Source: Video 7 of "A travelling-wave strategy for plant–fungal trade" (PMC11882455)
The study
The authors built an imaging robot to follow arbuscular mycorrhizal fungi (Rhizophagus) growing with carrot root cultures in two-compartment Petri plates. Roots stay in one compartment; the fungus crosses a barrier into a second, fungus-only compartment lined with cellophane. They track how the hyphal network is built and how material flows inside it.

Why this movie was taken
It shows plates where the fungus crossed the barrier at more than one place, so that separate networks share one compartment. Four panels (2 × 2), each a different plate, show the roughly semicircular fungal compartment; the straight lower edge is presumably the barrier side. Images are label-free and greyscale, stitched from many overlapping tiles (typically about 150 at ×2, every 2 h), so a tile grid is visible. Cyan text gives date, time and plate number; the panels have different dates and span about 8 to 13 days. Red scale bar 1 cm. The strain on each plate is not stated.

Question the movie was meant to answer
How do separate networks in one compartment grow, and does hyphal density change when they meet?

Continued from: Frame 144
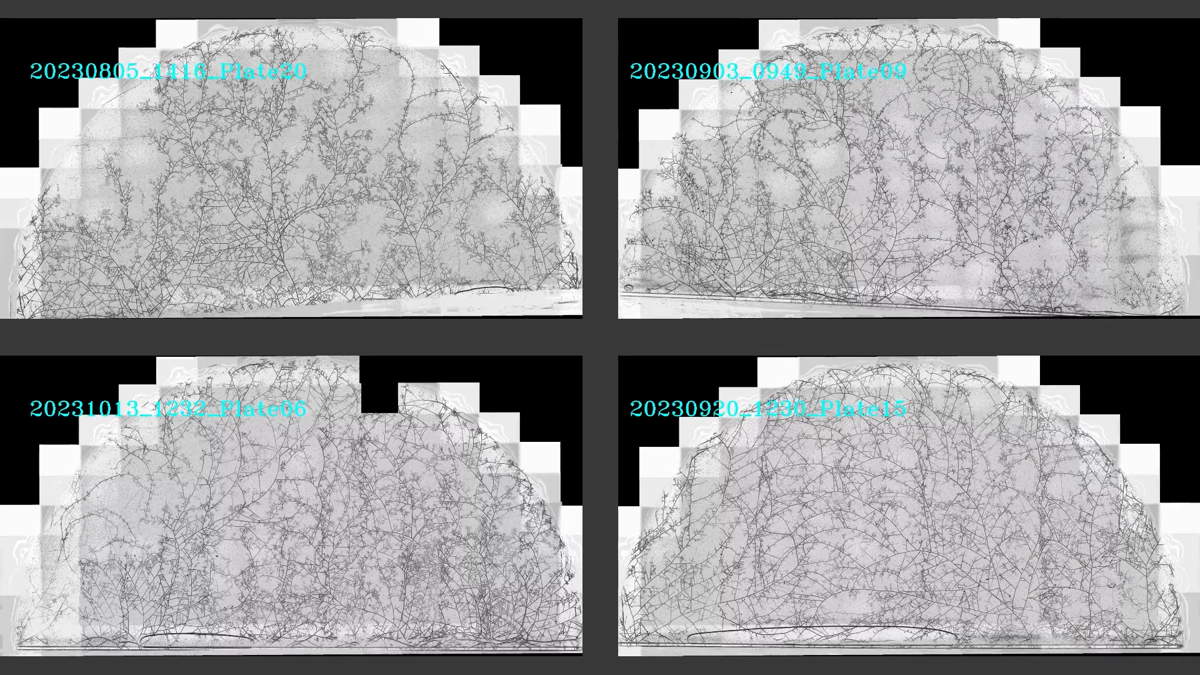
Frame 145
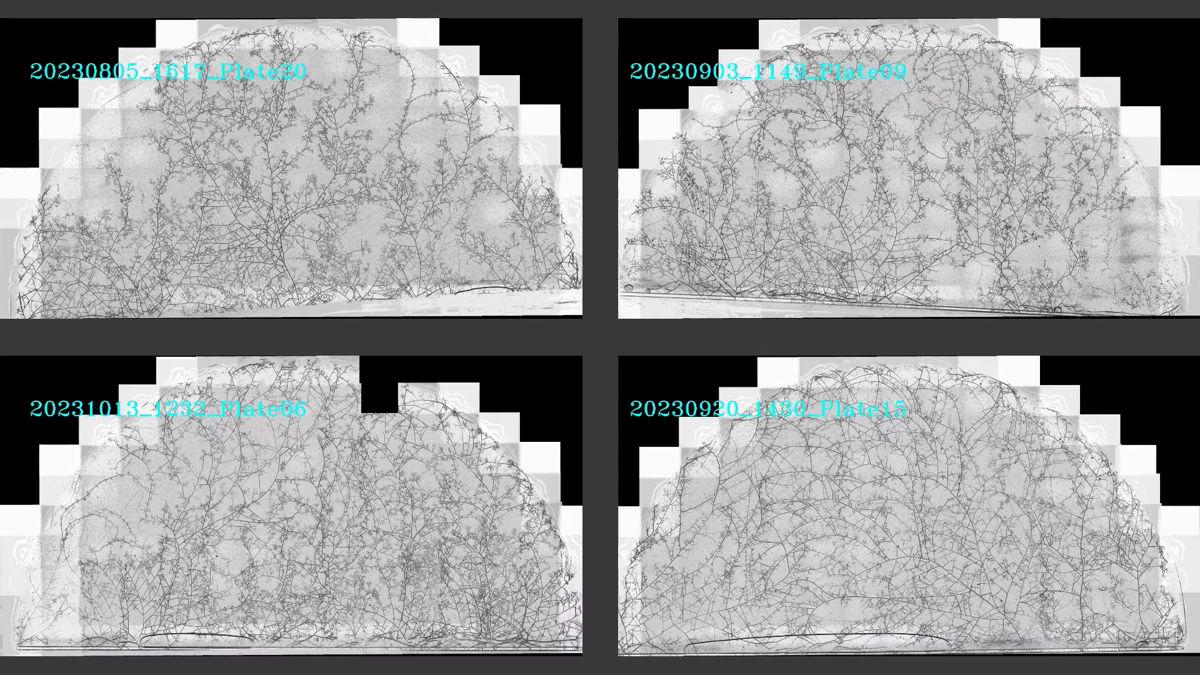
The networks made no resolvable advance in these two hours, and the saturated state holds. On Plate20 and Plate09, the trunks, fine branches and rounded bare pockets keep their pattern, with no sign of late infilling or dieback. Even at the earlier 0.2–0.3 mm per hour, tips would have gained only about 0.5 mm, so this interval extends the plateau without testing it further.

Plate15's hyphae seem rearranged because its tiles have been re-stitched; a network of fixed tubes would not reorganise this fast. Its long, arching hyphae still span the compartment and interlace across the former meeting zone without a ridge or bare strip, although the changed alignment means that fine differences in seam density there should be treated cautiously. These hyphae carry fewer bushy tufts than Plate20's, which could reflect strain or growing conditions. Transport probably continues through this standing mesh, but neither streaming nor fusion can be resolved. Plate06's clock remains stopped.

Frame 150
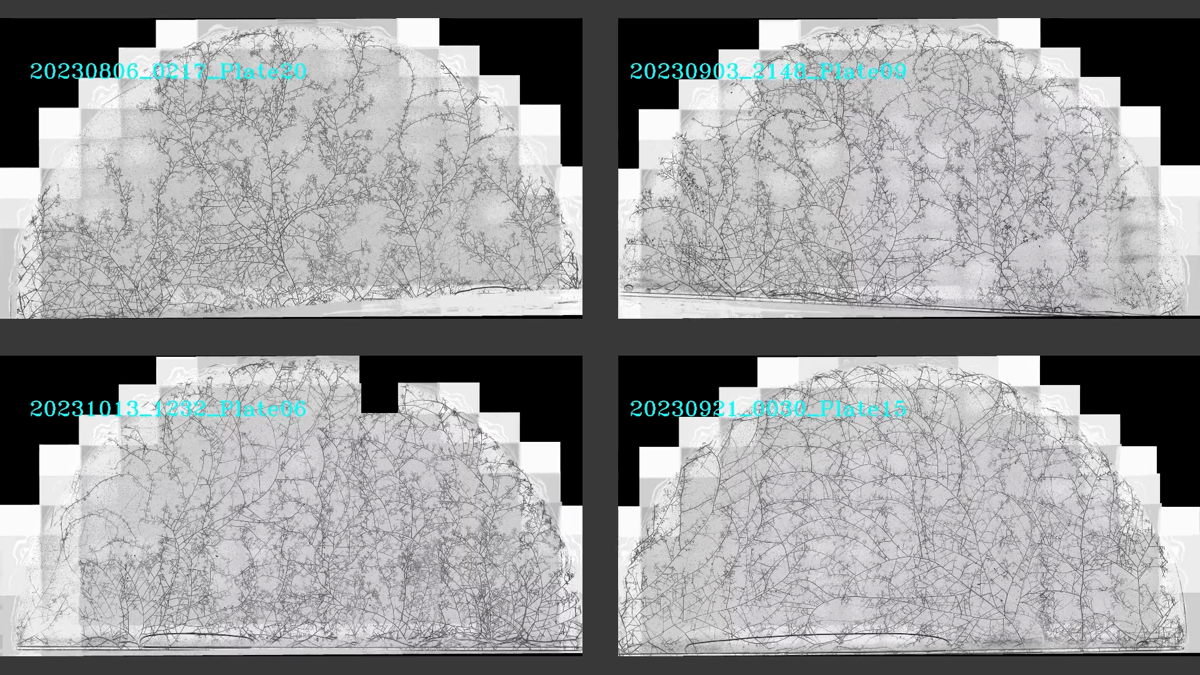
The networks stay saturated, with no resolvable advance over these 10 h. Tips running freely at the earlier 0.2–0.3 mm per hour would have gained about 2–3 mm, enough to see, yet the fronts and bare pockets on Plate20 and Plate09 keep their outlines. On Plate09 and Plate15 the near-standstill has lasted about two and a half days, and on Plate20 about a day and a half since its last runner met the crown.

Because Plate15's tiles kept the same alignment throughout, its meeting zone can be compared directly over this interval: the interlaced hyphae neither thicken nor thin there. This supports stable density after contact, though changes in the finest branches could escape this view. The persistence of trunks and branches without visible dieback suggests that the root still supplies enough carbon to maintain the hyphae, so scarce phosphate or few active tips nearby remain more likely limits on infilling than a collapse in supply.

The dark bodies on Plate09 remain in place without a visible increase. Streaming and fusion remain unresolved, and Plate06's clock is still stopped.

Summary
Each *Rhizophagus* colony is a carbon-fed foraging network. From other work, root sugars and lipids support hyphal growth, and the fungus returns phosphate. Here, runner tips explored at about 0.2–0.5 mm per hour and lateral branches filled in behind them, while older trunks stayed in place. These rates rest on the printed bar, which makes the compartment about 12 cm wide; if the dish is a common 9 cm one, they are about a quarter too high.

Small tufts at the barrier (Plate20, 23 July; Plate09, 21 August; Plate15, 8 September) were joined by further colonies, probably separate entries. Plate20's first two colonies met on 26 July, and Plate09's neighbours had meshed by 25 August. Plate06's two sides met beside the barrier on 8 October, partly through a runner of the corner-side colony that grew into the gap, and joined progressively to 13 October, when its clock stopped. Plate15's facing fronts met on 14 September and closed their wedge over the next days.

Extension stopped place by place as tips reached the rim or occupied ground. The last free tips kept nearly full pace: Plate09's and Plate15's rim sectors filled over a further day or so, and Plate20's lone runner grew for two more days until it met the crown. The networks then stood almost still, without visible dieback. This fits branching limited by local hyphal density, probably through nutrient depletion or crowding.

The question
The movie answers this largely. Separate networks kept growing until they met, then interlaced into a shared mesh. Plate15 is clearest: facing fronts approach at 20230729_1959, a continuous canopy spans the former gap by 20230802_1005, and it persists at 20230806_0217 (Plate20 clock). Plate09 at 20230825_23 and Plate06 at its 12–13 October frames agree.

Traced hyphal length per area at Plate15's seam rose from zero to the level of its flanks about two and a half days after contact, then stayed flat for three days within about 10% of them. Plate20's seam stayed below its flanks and Plate09's matched them soon after contact. Contact therefore caused neither a lasting ridge nor a bare strip. The traces miss the finest hyphae, stitching limits some comparisons, and fusion, strain identity and root-side links remain unknown. In other work, separate networks of one *R. irregularis* strain do fuse where they intersect (PMC9938072).

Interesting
1. Rounded bare pockets on Plate20 and Plate09 stayed open for days beside living-looking networks, with only a faint hypha entering one late. Nearby hyphae may have depleted phosphate, or too few active tips remained. The persistence is fairly certain, the cause is not. Adding phosphate to one pocket, with a mock-treated control, and tracking new tips would test this.

2. Rim hyphae on Plate06 and Plate20 bent along the wall. Plate20's last runner followed it and ended at a branch of the crown (2–4 August). The wall may redirect tips mechanically, though moisture or nutrients could attract them, and the ending could be fusion. I am sure of the path, unsure of the causes. Inert mid-plate barriers, and high-magnification imaging of streaming across the contact, would test them.

3. Small dark round bodies appeared on Plate09 from about 31 August, while Plate20 showed none. They may be young spores or spore clusters formed as exploration ended. I am fairly sure they appear, unsure what they are. High-magnification imaging and counts on replicate plates would tell.

4. Plate15 developed long, arching hyphae with fewer bushy tufts than Plate20. This could reflect strain, nutrients or carbon supply, and misaligned tiles may exaggerate the arches. Replicate plates of known strains with traced branch spacing would test it.

